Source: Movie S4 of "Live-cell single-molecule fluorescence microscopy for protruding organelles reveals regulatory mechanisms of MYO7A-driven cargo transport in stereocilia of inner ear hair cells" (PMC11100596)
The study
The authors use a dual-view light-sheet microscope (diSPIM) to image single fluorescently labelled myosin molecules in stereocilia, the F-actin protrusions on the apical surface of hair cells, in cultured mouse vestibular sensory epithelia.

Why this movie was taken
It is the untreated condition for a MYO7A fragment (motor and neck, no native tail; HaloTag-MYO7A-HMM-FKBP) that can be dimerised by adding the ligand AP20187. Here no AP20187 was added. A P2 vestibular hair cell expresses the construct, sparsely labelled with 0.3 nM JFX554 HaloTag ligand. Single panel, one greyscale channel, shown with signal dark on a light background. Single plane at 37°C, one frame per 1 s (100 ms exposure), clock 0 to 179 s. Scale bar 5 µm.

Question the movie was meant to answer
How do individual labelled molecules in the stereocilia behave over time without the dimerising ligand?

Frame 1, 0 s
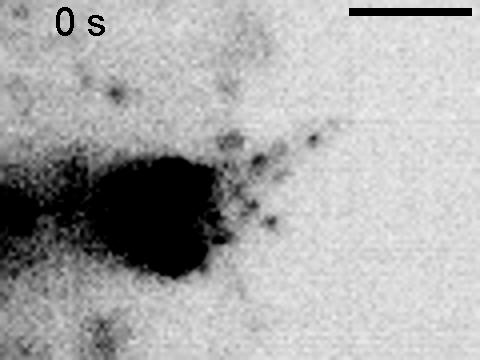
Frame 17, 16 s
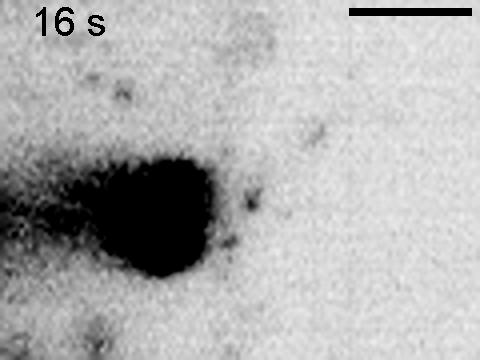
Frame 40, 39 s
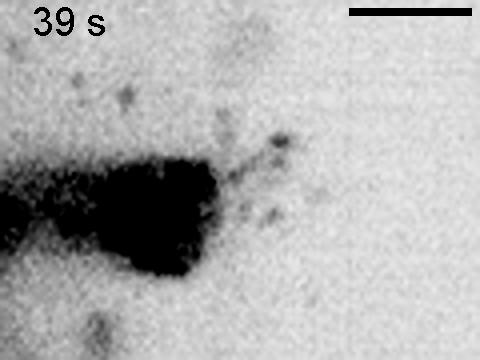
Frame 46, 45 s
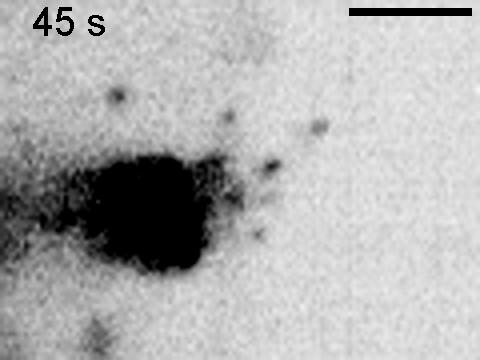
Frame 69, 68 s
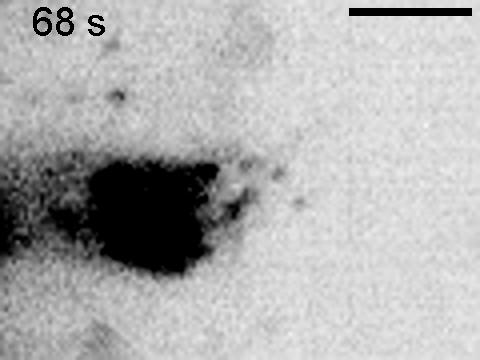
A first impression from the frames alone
Half-minute distal occupancy beside second-scale turnover. Seen in frames: signal recurs at one distal location through 0-31 s (frames 1, 6, 17, 21, 26, 31) while nearby puncta change every frame. Established knowledge: a single unpaired myosin head is not expected to stay on actin so long at cellular ATP, and a freely diffusing protein would leave in well under a second. Inference: an inactive motor, rebinding in a restricted tip space, a small oligomer or ligand-independent pairing could explain it. The hold also bears on identity, because unfused HaloTag should not readily produce it.

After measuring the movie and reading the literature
A stuck tag molecule in the diffusion control
One glowing spot really does sit still for about 34 seconds in this hair cell's bundle, but the movie is the free-tag control rather than the myosin fragment, and the authors already mark this spot as a tag molecule that probably got stuck.

In this hair cell most labelled spots in the stereocilia change from one second to the next, but one does not. About 4 µm from the soma a spot stays within roughly 0.07 µm (sd) through frames 1-34 and is gone at frame 35. A spot linker found it in 32 of those 34 frames, and in 200 shuffles of frame order no run exceeded 16 frames. It is one of three clear holds among 781 runs, 86% of which last a single frame. The observation is real, for one site in one cell.

Its meaning changes once the movie is identified. The file was supplied as untreated MYO7A-HMM-FKBP (Movie S4), with a caution about identity. Frame 1 is, by eye, the image printed in Fig. 1f as 'Non-fused HaloTag', with the same cell and puncta. A kymograph close to the printed arrowhead line shows both long streaks of the printed kymogram, at 0-34 s and 155-170 s. That line was chosen by search to show both streaks; a first hand-placed line showed the second more weakly. Their times were not fitted. The cell printed in Fig. 2f for untreated MYO7A-HMM-FKBP is media-6. So this movie is S2, the diffusion control.

There is no motor fragment here to be inactive, to rebind or to pair. The first reader argued that unfused HaloTag should not readily hold for so long; the hold is in the unfused HaloTag cell. That defeats the identity argument. It does not compare how often holds occur with and without the motor, and my attempt to do so was uninformative because the other movies are too crowded.

The authors saw it. Open arrows in Fig. 1f sit on this streak, and the text calls it a few molecules stuck in stereocilia. The 2025 journal version suggests non-specific binding and gives a HaloTag half-life of 0.46 frames and a JFX554 bleaching half-time of 61 frames. A 34-frame hold of one dye fits that rate (inference).

Some measurements do not fit one steady fluorophore: a dim stretch at frames 15-19, a bright one at 20-25, a gradual decline to 34, and only 26 of 34 frames clearly above background in a wide aperture. Blinking, focus, passing visitors or a second molecule cannot be separated, nor can labelled protein from stray dye. None of these would make the event new.

By-product: media numbers do not equal movie numbers in this deposit, so other observations made on media-4 as 'MYO7A without ligand' should be re-read as HaloTag alone.

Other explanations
MYO7A monomer held on actin, inactive motor, or ligand-independent pairing (first reader): 0.01. Against: the movie is the HaloTag-only control.
Several unrelated visitors or local rebinding in a restricted space as the main cause: 0.05. For: dim frames 15-19, second spots within resolution at frames 11, 12, 24. Against: shuffle maximum 16 frames, and the site shows only brief visits after frame 34.
Free dye, dye aggregate or autofluorescence rather than labelled HaloTag: 0.08. Cannot be separated in one channel; A is not brighter than its neighbours.
Camera or encoding artefact: <0.01. The site goes dark and frames differ.

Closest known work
PMC11100596 (source, opened): same spot, same cell, same reading. Left over: only my numbers for the hold.
PMC12402077 (Nat Commun 2025 version, opened): a few non-fused HaloTag molecules stay in one place 'probably due to non-specific binding to the stereocilium structure'; HaloTag half-life 0.46 frames; JFX554 bleaching half-time 61 frames. Same finding, population quantified.
PMC5809147 (Spot-On, opened): Halo-3xNLS overwhelmingly free in nuclei; same kind of control, different compartment and time scale.
PMC11142366 (another preprint of the same work): seen in search only, not opened. Nothing new remains.

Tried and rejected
Chance re-occupancy as the whole cause: shuffle maximum 16 frames. Drift: the reference spot scatters more (2.7 px) than A moves, so no motion claim. Step counting: too noisy and too many passing spots, molecule number left open. Shuffle test in media-3 and media-6: uninformative. D and E as holds: dropped as weak. media-1 (500 frames, circles), media-2 (0.1 s sampling) and media-5 (circles): viewed but not measured.

